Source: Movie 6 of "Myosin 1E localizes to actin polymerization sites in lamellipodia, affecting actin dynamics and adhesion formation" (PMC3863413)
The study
The authors express fluorescently tagged Myosin 1 proteins, actin markers and adhesion proteins in cultured cells, mainly RPTPα+/+ mouse embryonic fibroblasts, and film them as they spread on fibronectin-coated glass. They ask where the long-tailed motor Myosin 1E goes in the lamellipodium and what it does there.

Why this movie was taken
It is one of a set pairing Myosin 1E with different adhesion or actin-related proteins. A spreading cell co-expresses mApple-Myosin 1E (red) and GFP-paxillin (green), a protein of cell–matrix adhesions. No mutant, knockdown or drug is described for it. Imaging is by TIRF (100× objective), which shows the thin layer next to the glass. Three panels show the same region: Myo1E (left), Paxillin (middle), Merged (right). Frames are 2 s apart; the printed clock runs from 0 to 218 s. Scale bar 5 µm.

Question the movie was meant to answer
Where and when do Myosin 1E and paxillin appear in the lamellipodium of a spreading cell, and how do their distributions compare over time?

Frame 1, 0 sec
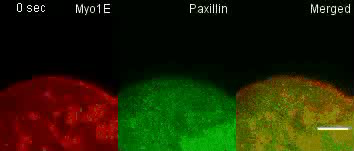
A fibroblast spreading on fibronectin pushes out a lamellipodium, a thin sheet in which Arp2/3-branched actin polymerises against the membrane while the network flows rearward. Integrins behind the edge bind fibronectin and recruit paxillin, a scaffold that enters nascent adhesions early and stays as some mature under tension. Myosin 1E is a single-headed motor: its head binds actin, its basic TH1 tail binds acidic membrane lipids, and its SH3 domain binds other proteins, so it could link the membrane to growing actin. Filming both proteins in the TIRF layer asks whether Myosin 1E sits at the advancing membrane, in adhesions, or moves between them, and which arrives first.

At the start, the cell presents a smooth, convex margin, as expected of a broad lamellipodial front, though one frame cannot show whether it is advancing. Myosin 1E already lines this margin as a thin rim, and the merge shows it outweighing paxillin there; more lies in patches further inside. Paxillin is diffuse and stronger toward the cell body, with no distinct adhesions resolved, so it is probably mostly cytosolic here, although small nascent adhesions could be lost in the compression. Myosin 1E therefore seems to occupy the edge without a matching paxillin enrichment.

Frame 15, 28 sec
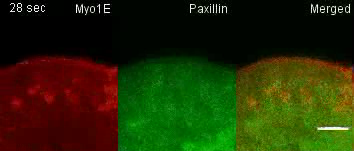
The lamellipodium is advancing fast and without pausing: its crest moves about 3 µm in 28 s, roughly 0.1 µm/s, and the margin flattens as its lower flank catches up. Actin assembly at the membrane is therefore probably outpacing rearward flow, in what looks like continuous spreading. Myosin 1E stays in a thin rim on the moving margin throughout, so it is kept at or continually re-recruited to the new edge. Paxillin fills in behind without a comparable rim; its faint mottling is not clearly adhesions.

Inside, the Myosin 1E patches behave differently. The clearest ones stay nearly fixed relative to the glass, so the edge leaves them behind, which argues against forward transport with the front. Deeper patches fade, perhaps because Myosin 1E disperses or the ventral membrane lifts from the TIRF layer. The front-most patches lack strong paxillin counterparts, so they may be endocytic or close-contact membrane sites rather than mature adhesions.

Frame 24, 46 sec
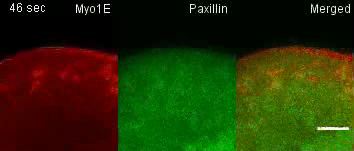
The lamellipodium is still advancing at close to its earlier rate, about 1.6 µm at the crest in 18 s, and somewhat more on its right flank. Myosin 1E stays on the moving margin and its rim is strongest along that faster flank, as expected if it associates with membrane where actin is assembling, though correlation does not show that it drives protrusion.

Behind the edge, the Myosin 1E patches turn over in place. Several in the rear row hold their position on the glass until about 36 s and then fade by 40 s, while a new row forms roughly 3 µm further forward. The zone therefore keeps up with the cell by local assembly and loss, not by sliding patches. What triggers them is unclear; transient ventral membrane contacts, endocytic sites or short-lived adhesions would all fit.

Paxillin still forms no rim. Some patches overlap with faint paxillin mottling, so adhesion involvement remains possible, but no distinct, maturing adhesions are visible.

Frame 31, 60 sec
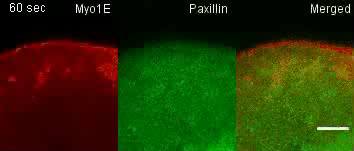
The lamellipodium keeps protruding, a little more slowly at the crest: about 1 µm in 14 s, or 0.07 to 0.08 µm/s, with both flanks advancing at least as far. Myosin 1E stays as a continuous thin rim on this moving membrane while paxillin remains without one, so the motor's edge localisation does not appear to require paxillin-rich adhesions there.

Behind the edge, Myosin 1E sites differ in lifetime. The cluster beneath the right flank stays roughly in place and brightens from about 56 s, the central pair weakens, and a small patch emerges near the left flank by 58 s. This points to local recruitment and loss rather than a wave travelling with the front. Several patches look mixed with paxillin in the merge, but paxillin itself is only diffuse and finely mottled. Nascent adhesions therefore remain possible, yet the overlap could simply reflect cytosolic paxillin; the abrupt sharpening at 60 s is probably compression, not synchronous adhesion assembly.

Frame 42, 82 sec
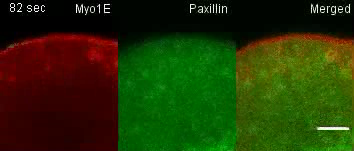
The lamellipodium is still protruding but slowing: its crest gains about 1.1 µm in 22 s, near 0.05 µm/s, with a similar advance on the right flank and slightly less on the left. Net actin extension at the membrane has therefore dropped, whether from slower assembly or faster rearward flow. Myosin 1E nevertheless keeps its continuous rim, so its retention there does not require the fastest protrusion.

Behind the edge, Myosin 1E sites are replaced further forward. The central pair fades first and its left neighbour follows after about 72 s. Under the right flank, a new patch appears by 68 to 72 s about 2.5 µm ahead of the old cluster while that cluster is still bright, then strengthens as the old one fades. The overlap supports fresh recruitment over sliding.

Paxillin now shows faint, coarser patches, roughly 10 to 15% above their surroundings, some 1 to 2 µm beside or behind faded Myosin 1E sites. The pairing is inconsistent: the old right-flank cluster sits on raised paxillin both while it is bright and as it fades, whereas the new, stronger cluster has no clear paxillin excess. A bright Myosin 1E patch therefore need not contain an adhesion, and paxillin does not simply follow it at each spot.

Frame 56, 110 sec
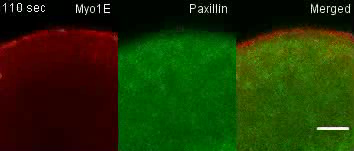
The lamellipodium is still protruding but slowing further: the crest gains about 0.8 µm in 28 s, near 0.03 µm/s, and the flanks advance by a similar amount. Net edge extension is now roughly a third of its early rate. Myosin 1E keeps a continuous rim, now perhaps thinner, so slow protrusion is enough to retain it at the membrane.

Behind the edge, the Myosin 1E patch under the right flank stays nearly fixed until 92 s, shrinks by 96 s and has largely gone by 100 s, leaving a faint streak. Its dispersal is quick compared with its tens of seconds of persistence, and this time no comparably bright patch forms ahead of it. Recruitment has probably paused along with the slower advance, although compression could hide weak patches.

Paxillin begins to catch up with the slowing front. From about 90 s it strengthens in the first 1 to 2 µm behind the margin, by roughly 15 to 20% on the left and centre and much less on the right, so its shoulder now lies closer to an edge that still carries the Myosin 1E rim. The slower sheet probably leaves paxillin more time to enter small adhesions or cytoplasm more time to fill in. One faint paxillin spot further back holds its place on the glass, consistent with an anchored adhesion. At most individual Myosin 1E patch sites, however, paxillin was only slightly raised and did not outlast the patch, so succession at single sites is not supported.

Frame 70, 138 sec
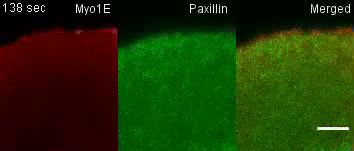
The lamellipodium has nearly stopped advancing: its crest gains at most a few tenths of a micrometre, mostly before about 120 s, then holds. The left flank is static or slips slightly back, while the right gains 0.3 to 0.5 µm, so the front flattens. Actin assembly and rearward flow are probably now close to balance along most of the margin.

Myosin 1E's continuous rim breaks into short segments along a slightly uneven edge. Gaps open first at the crest and just left of it, at about 122 to 126 s, while the right flank, the last part to advance, keeps the clearest rim at 138 s. Slow protrusion retained the rim, but full occupancy may need ongoing assembly. Alternatively, the edge may be ruffling, lifting some membrane out of the TIRF layer; compression also blurs exactly when the gaps open. No bright inner Myosin 1E patches return.

Paxillin keeps strengthening just behind the margin, by about 15 to 20% along its whole length after about 120 s, and by 138 s it forms a mottled band as bright as the interior, most distinct left of centre. One faint spot further back stays fixed on the glass. In other fibroblasts, late spreading, when pauses and contractions replace continuous advance, is when stable adhesions form (PMC2581916), which would fit, though discrete adhesions remain unresolved here.

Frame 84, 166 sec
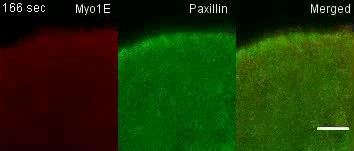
The lamellipodium has stalled, and its margin is changing from Myosin 1E-rich to paxillin-rich. The crest holds its position, and the paxillin boundary does not move. On the left flank, however, the outer Myosin 1E boundary falls back by about half a micrometre or slightly more, until it meets the paxillin boundary. The thin fringe of membrane that had lain ahead of paxillin has therefore withdrawn there, as rearward flow exceeds assembly, or has lifted off the glass.

Myosin 1E's remaining rim segments dwindle, on the right from about 142 s, where the last clear ones persist until about 156 s; by 166 s only traces remain. Bleaching could explain the general dimming, but evenly lost signal should not erase the rim's contrast with the interior, although compression of such a dim signal could. Loss of Myosin 1E from a non-protruding membrane is therefore likely but unproven.

Paxillin, meanwhile, narrows into a brighter band along the left and central margin from about 148 to 152 s, now clearly above the interior. It probably marks closely packed small adhesions forming under the paused edge, as in other spreading cells, though thicker or closer-lying cytoplasm would also brighten it.

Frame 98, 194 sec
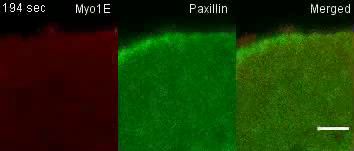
The paused cell is consolidating its left margin, and probably starting to protrude again beyond it. Paxillin tightens from a mottled strip into a brighter, nearly continuous band by about 184 s, while the interior stays diffuse. The band stays almost fixed on the glass and gains about 10 to 15% in brightness, as expected if paxillin is building up in closely packed adhesions under a stationary edge. More cytoplasm near the glass would be expected to brighten a broader zone.

From about 178 to 180 s, Myosin 1E appears outside this band on the far left, and by 190 to 194 s it extends 1 to 2 µm past it with much less paxillin. A small Myosin 1E spot also appears just ahead of the crest at 186 s, peaks near 190 s and is fading by 194 s, so that advance of membrane onto the glass is brief, whereas the one on the left persists. Myosin 1E has probably re-entered fresh membrane extensions, leaving paxillin at the old edge. Alternatively, these could be ruffles touching down; the dim, compressed signal makes their outlines uncertain. No continuous rim has returned.

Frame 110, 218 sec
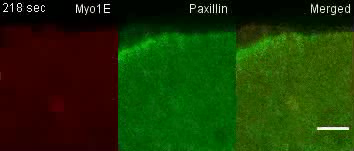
The left margin is protruding again beyond its paxillin band, which strengthens the earlier reading of renewed extension. The Myosin 1E-containing zone persists throughout, widens toward the crest from about 204 s and reaches roughly 1 µm further out by 218 s. That persistence makes a brief ruffle touching down less likely. The new sheet fills with Myosin 1E before paxillin: by 218 s Myosin 1E there reaches about three-quarters of its interior level, while paxillin climbs slowly to about half of its own. The bright paxillin band stays fixed on the glass, as expected of substrate-anchored adhesions left behind by a new lamellipodium.

Near the crest, paxillin resolves into short, separate patches by about 206 to 218 s, probably small adhesions maturing under the paused edge. Well behind the front, about 12 µm, a Myosin 1E spot sharpens at 216 to 218 s, and paxillin rises there slightly too. The ventral membrane may simply be settling closer to the glass, which would brighten both; its identity is unknown.

Overall, Myosin 1E accompanies protruding membrane, whereas paxillin accumulates where the edge slows and stalls. This timing fits Myosin 1E arriving at the margin before adhesions assemble, but does not show that it causes their assembly.

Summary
In a spreading fibroblast, actin assembly pushes the membrane outward while integrin adhesions holding paxillin anchor the cell to fibronectin. From 0 to 46 s this lamellipodium advanced about 4.7 µm, near 0.1 µm/s. Myosin 1E kept a thin rim on the moving membrane, probably through its lipid-binding tail, actin-binding head or both. Behind it, Myosin 1E patches appeared and faded in place, with new ones forming further forward, until about 100 s. Paxillin stayed diffuse or finely mottled, rising only gradually behind the edge. Advance slowed to about 0.03 µm/s by 110 s and nearly stopped by about 120 s. Paxillin began to strengthen behind the margin at about 90 s, as the edge slowed, and became a marginal band from about 148 s, probably closely packed small adhesions. Myosin 1E's rim broke up from about 122 to 126 s, lasted longest on the right flank and had mostly gone by 166 s. From about 180 s, the left flank appeared to extend beyond its stationary paxillin band, filling with dim Myosin 1E ahead of paxillin.

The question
The movie answers this partly. Myosin 1E occupies the edge during protrusion (0, 46 and 110 s), when paxillin forms no rim. Paxillin builds up gradually behind the slowing edge while the rim is still present, exceeds its interior level only after the stall (about 140 s), and by 218 s forms a bright band with short patches nearby. At the margin the two are therefore largely separate in place and peak in succession, Myosin 1E first, with an overlap in time between about 90 and 140 s. Behind the edge, Myosin 1E patches match paxillin mottling only weakly, and the brightest late patch has no clear paxillin partner. In a companion movie the same kind of patches matches β3-integrin much more closely. Here cytosolic paxillin could add to apparent overlap, and compression may hide small adhesions. Myosin 1E's late loss is less certain, since bleaching and compression weaken its signal. One untreated cell cannot show that Myosin 1E causes adhesion assembly.

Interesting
First, Myosin 1E's rim survived a roughly threefold slowing but broke up near arrest, and it lasted longest where the edge advanced last. Retention may need ongoing actin assembly or a particular membrane state. In a companion movie with Lifeact, the rim disappears and returns within tens of seconds, so its loss can be reversible and need not be bleaching. Confidence is moderate. Acute Arp2/3 inhibition, with a membrane marker to correct for ruffling, would test this.

Second, inner Myosin 1E patches persisted for tens of seconds, stayed nearly fixed on the glass and were replaced 2 to 4 µm further forward. Local turnover is fairly secure. Companion movies place such patches on β3-integrin and actin-rich spots, yet here paxillin is at most slightly raised at most of them. They may be integrin-containing contacts that hold little paxillin, though endocytic sites or close membrane contacts remain possible. Imaging Myosin 1E, integrin and paxillin together, with clathrin in a parallel set, would help distinguish these.

Third, renewed extension appeared beyond the flank with the strongest paxillin band. In other spreading fibroblasts, VASP occupies both the protrusion tip and rows of adhesions during periodic contractions, then only the tip when continuous protrusion resumes (PMC2581916), a similar switch. Adhesions may anchor the actin network, so that assembly again yields protrusion. Confidence is low because the new sheet is dim. Less compressed imaging should confirm it first; actin speckle tracking while perturbing integrin–actin coupling through talin would then test the mechanism.

